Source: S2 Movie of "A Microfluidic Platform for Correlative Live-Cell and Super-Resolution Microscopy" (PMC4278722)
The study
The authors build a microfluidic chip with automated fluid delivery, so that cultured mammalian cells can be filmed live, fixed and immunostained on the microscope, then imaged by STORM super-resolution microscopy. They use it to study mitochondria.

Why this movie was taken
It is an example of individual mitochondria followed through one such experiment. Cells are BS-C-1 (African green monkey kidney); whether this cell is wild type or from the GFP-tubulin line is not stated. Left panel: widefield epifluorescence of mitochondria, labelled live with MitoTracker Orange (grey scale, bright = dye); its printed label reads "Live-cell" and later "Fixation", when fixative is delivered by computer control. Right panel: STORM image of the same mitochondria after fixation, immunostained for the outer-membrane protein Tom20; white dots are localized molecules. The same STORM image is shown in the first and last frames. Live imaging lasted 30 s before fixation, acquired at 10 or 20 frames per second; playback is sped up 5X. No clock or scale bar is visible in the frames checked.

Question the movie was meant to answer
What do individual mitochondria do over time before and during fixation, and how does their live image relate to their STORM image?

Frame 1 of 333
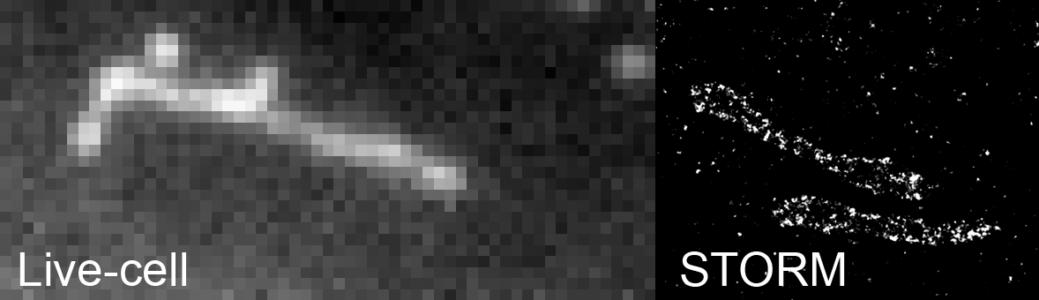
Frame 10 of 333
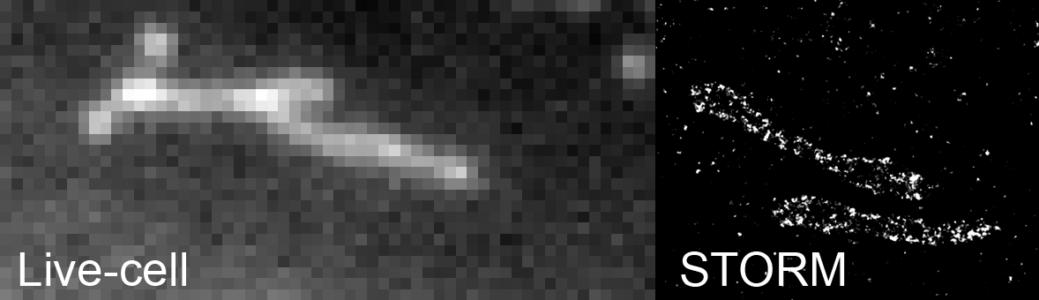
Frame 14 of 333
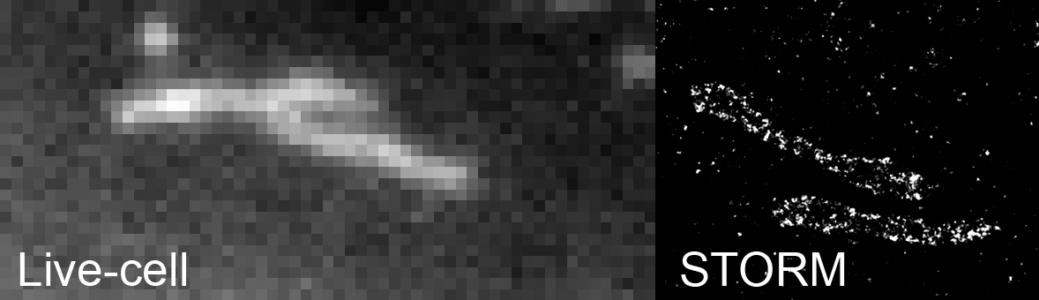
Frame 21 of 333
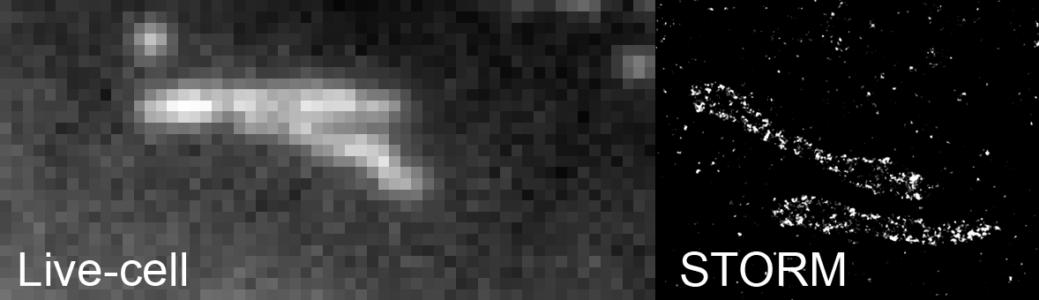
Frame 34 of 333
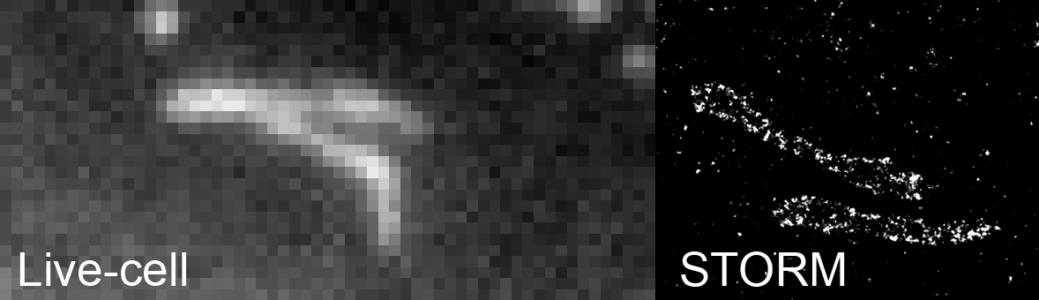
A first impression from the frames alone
Length bookkeeping suggests two pre-existing mitochondria that slid until their ends met, which would make the later parting an undocking rather than a division. Seen, by rough tracing only: hook plus stem plus side projection in frame 1 has about the same contour length as the first mitochondrion during its slide (frames 14-67) and after fixation. The long limb beyond the projection in frame 1 roughly matches the final second mitochondrion. On this reading the second's inner end starts near the projection, is the offset dye-rich patch in frames 48-58, and meets the first's trailing end at about frame 65. The sliding stops there and the ends stay coupled for about 110 frames. Established: mitochondria elsewhere dock end to end and can fuse transiently (kiss-and-run). Inference: this is a slide, end-dock and release sequence, which the notes left as an open choice between division and detachment. A branch point migrating to the end of one continuous tubule remains possible.

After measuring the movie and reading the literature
Two mitochondria slide, couple, then part
In one filmed event, what looks like a forked mitochondrion is better explained, by length alone, as two: one seems to slide about 2.7 micrometres past the end of the other, stay joined near the tips for about 18 seconds and come away, though whether they were ever fused was not tested.

This is one event in one cell, and the tests that would settle it could not be run: there is no matrix photoactivation, membrane marker or microtubule channel, and only the published movie is available. What follows rests on length.

The movie opens with what looks like one mitochondrion carrying a side projection and ends with two. The first reader proposed that there were always two and that the parting was an undocking.

I reduced the display to camera pixels (0.157 um) and traced contours from hand-placed seeds. The path from the left tail to the side-projection tip (organelle A) is 21.0-24.0 pixels in 32 of 32 traced frames, through slide, V, parallel phase and parting. The path from the same tail to the lower tip falls from 40 to 23 pixels by frame 46. The shortening is 2.7 um, in bouts of about 1.1 and 0.4 um/s. A's length still drifts by up to 10%, more than the 0.4-0.7 pixel tracing error.

The second organelle, B, fits less well: 21.8-24.0 pixels while coupled (14 of 14 traced frames) and 20.0-20.5 after release (3 of 3). Its inner end is hidden before the V, so placing it by the projection in frame 1 assumes the later length. Sliding is essentially over by frame 46, not 65. A bridge at the joint persists to frame 172 and falls between 174 and 180, so coupling lasts about 18 s. The contact is near the tips, not strictly end to end.

Dye does not support the reading cleanly. The bright patch in frame 1 seems to move with A, A's dye profile is not conserved, and total dye drifts. The stem is not doubled in frames 14-31, though the ratio rises to 0.82 in 32-37.

I put two separate bodies at about 65%. The main rival, about 25%, is one branched mitochondrion whose fused junction slides along A to its tip and then divides. It gives the same bookkeeping, but requires a junction to travel 2.7 um in about 7 s. Even if there were two bodies, brief fusion during coupling is not excluded, so 'undocking rather than division' is not shown.

The parts of the source paper I read and Fig 4 do not report the event; Figs 1-3, 5 and the supplement images were not viewed. Contact followed by parting is known, as is untethering; the two closest papers could not be opened. The other movies were looked at only in samples and showed no repeat.

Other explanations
1. One fused three-way mitochondrion whose branch point migrates along A to its tip and then divides (about 25%). For: continuous signal; same length bookkeeping if B's fused foot slides along an unchanged A; no clean overlap brightness. Against: the junction must travel 2.7 um at up to 1.1 um/s with A's length kept within 10%, and division at the old contact site would be a coincidence. Not excluded.
2. Two bodies that dock, fuse transiently in frames 46-174 and divide (kiss-and-run). A sub-case of the two-body reading, about 35% within it. For: continuous bridge. Untested: no matrix marker.
3. Two tubules zipped along the whole stem (about 3%). For: ratio 0.82 in frames 32-37. Against: 0.61-0.64 in frames 14-31; peeling does not keep A constant while the other path shortens.
4. One long tail-to-lower-tip tubule with a separate short side piece (about 2%). Against: it would shrink from 40 to 23 px in ~7 s.
5. Two bodies overlapping in projection, never coupled (about 5%). For: widefield cannot resolve depth, and the paper itself warns of this. Against: the bridge persists for ~110 frames while both move.
6. Artefact: the one near-duplicate pair, 191/192, is outside the event. Focus loss near 186-193 lowers brightness there.

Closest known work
Nearest opened: PMC3359327 (passages), fusion then fission in HeLa and MEF cells, e.g. two isolated mitochondria fuse at 15 s and separate at 60 s. Same: contact then parting within tens of seconds. Differs: events are called by physical merging; I saw no length-conserved slide before contact in the passages read. What is left as new is only that prior slide, in one event.
PMC3486901 (passages): tip-to-tip and tip-to-side fusion and fission as dominant reactions; some branch points are overlays. Same geometry, but a network model.
PMC9437119 (passages): cites Wong 2019b for inter-mitochondrial untethering promoted by Drp1 GTP hydrolysis, so undocking is an established idea; its own subject is lysosomes.
PMC9626967 (passages): review of kiss-and-run, citing Liu 2009.
Tried, not in the open collection: PMC2771091 (Liu 2009) and PMC6726396 (Wong 2019b). These are the closest leads and may already describe this sequence.

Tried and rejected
Frame-1 patch as proof of overlap: at the predicted place but seems to move with A. A's dye banding as an identity tag: correlation negative in the earliest frames. Total dye conservation: confounded by focus, bleaching and contact with the round body. Exact B conservation: fails by 2-3 px. End of sliding at frame 65: lengths put it near 46. Motor or track geometry: no microtubule channel. Searches 23-25, 28-29, 32-33, 35 and 39 gave background papers but no match to the whole sequence.

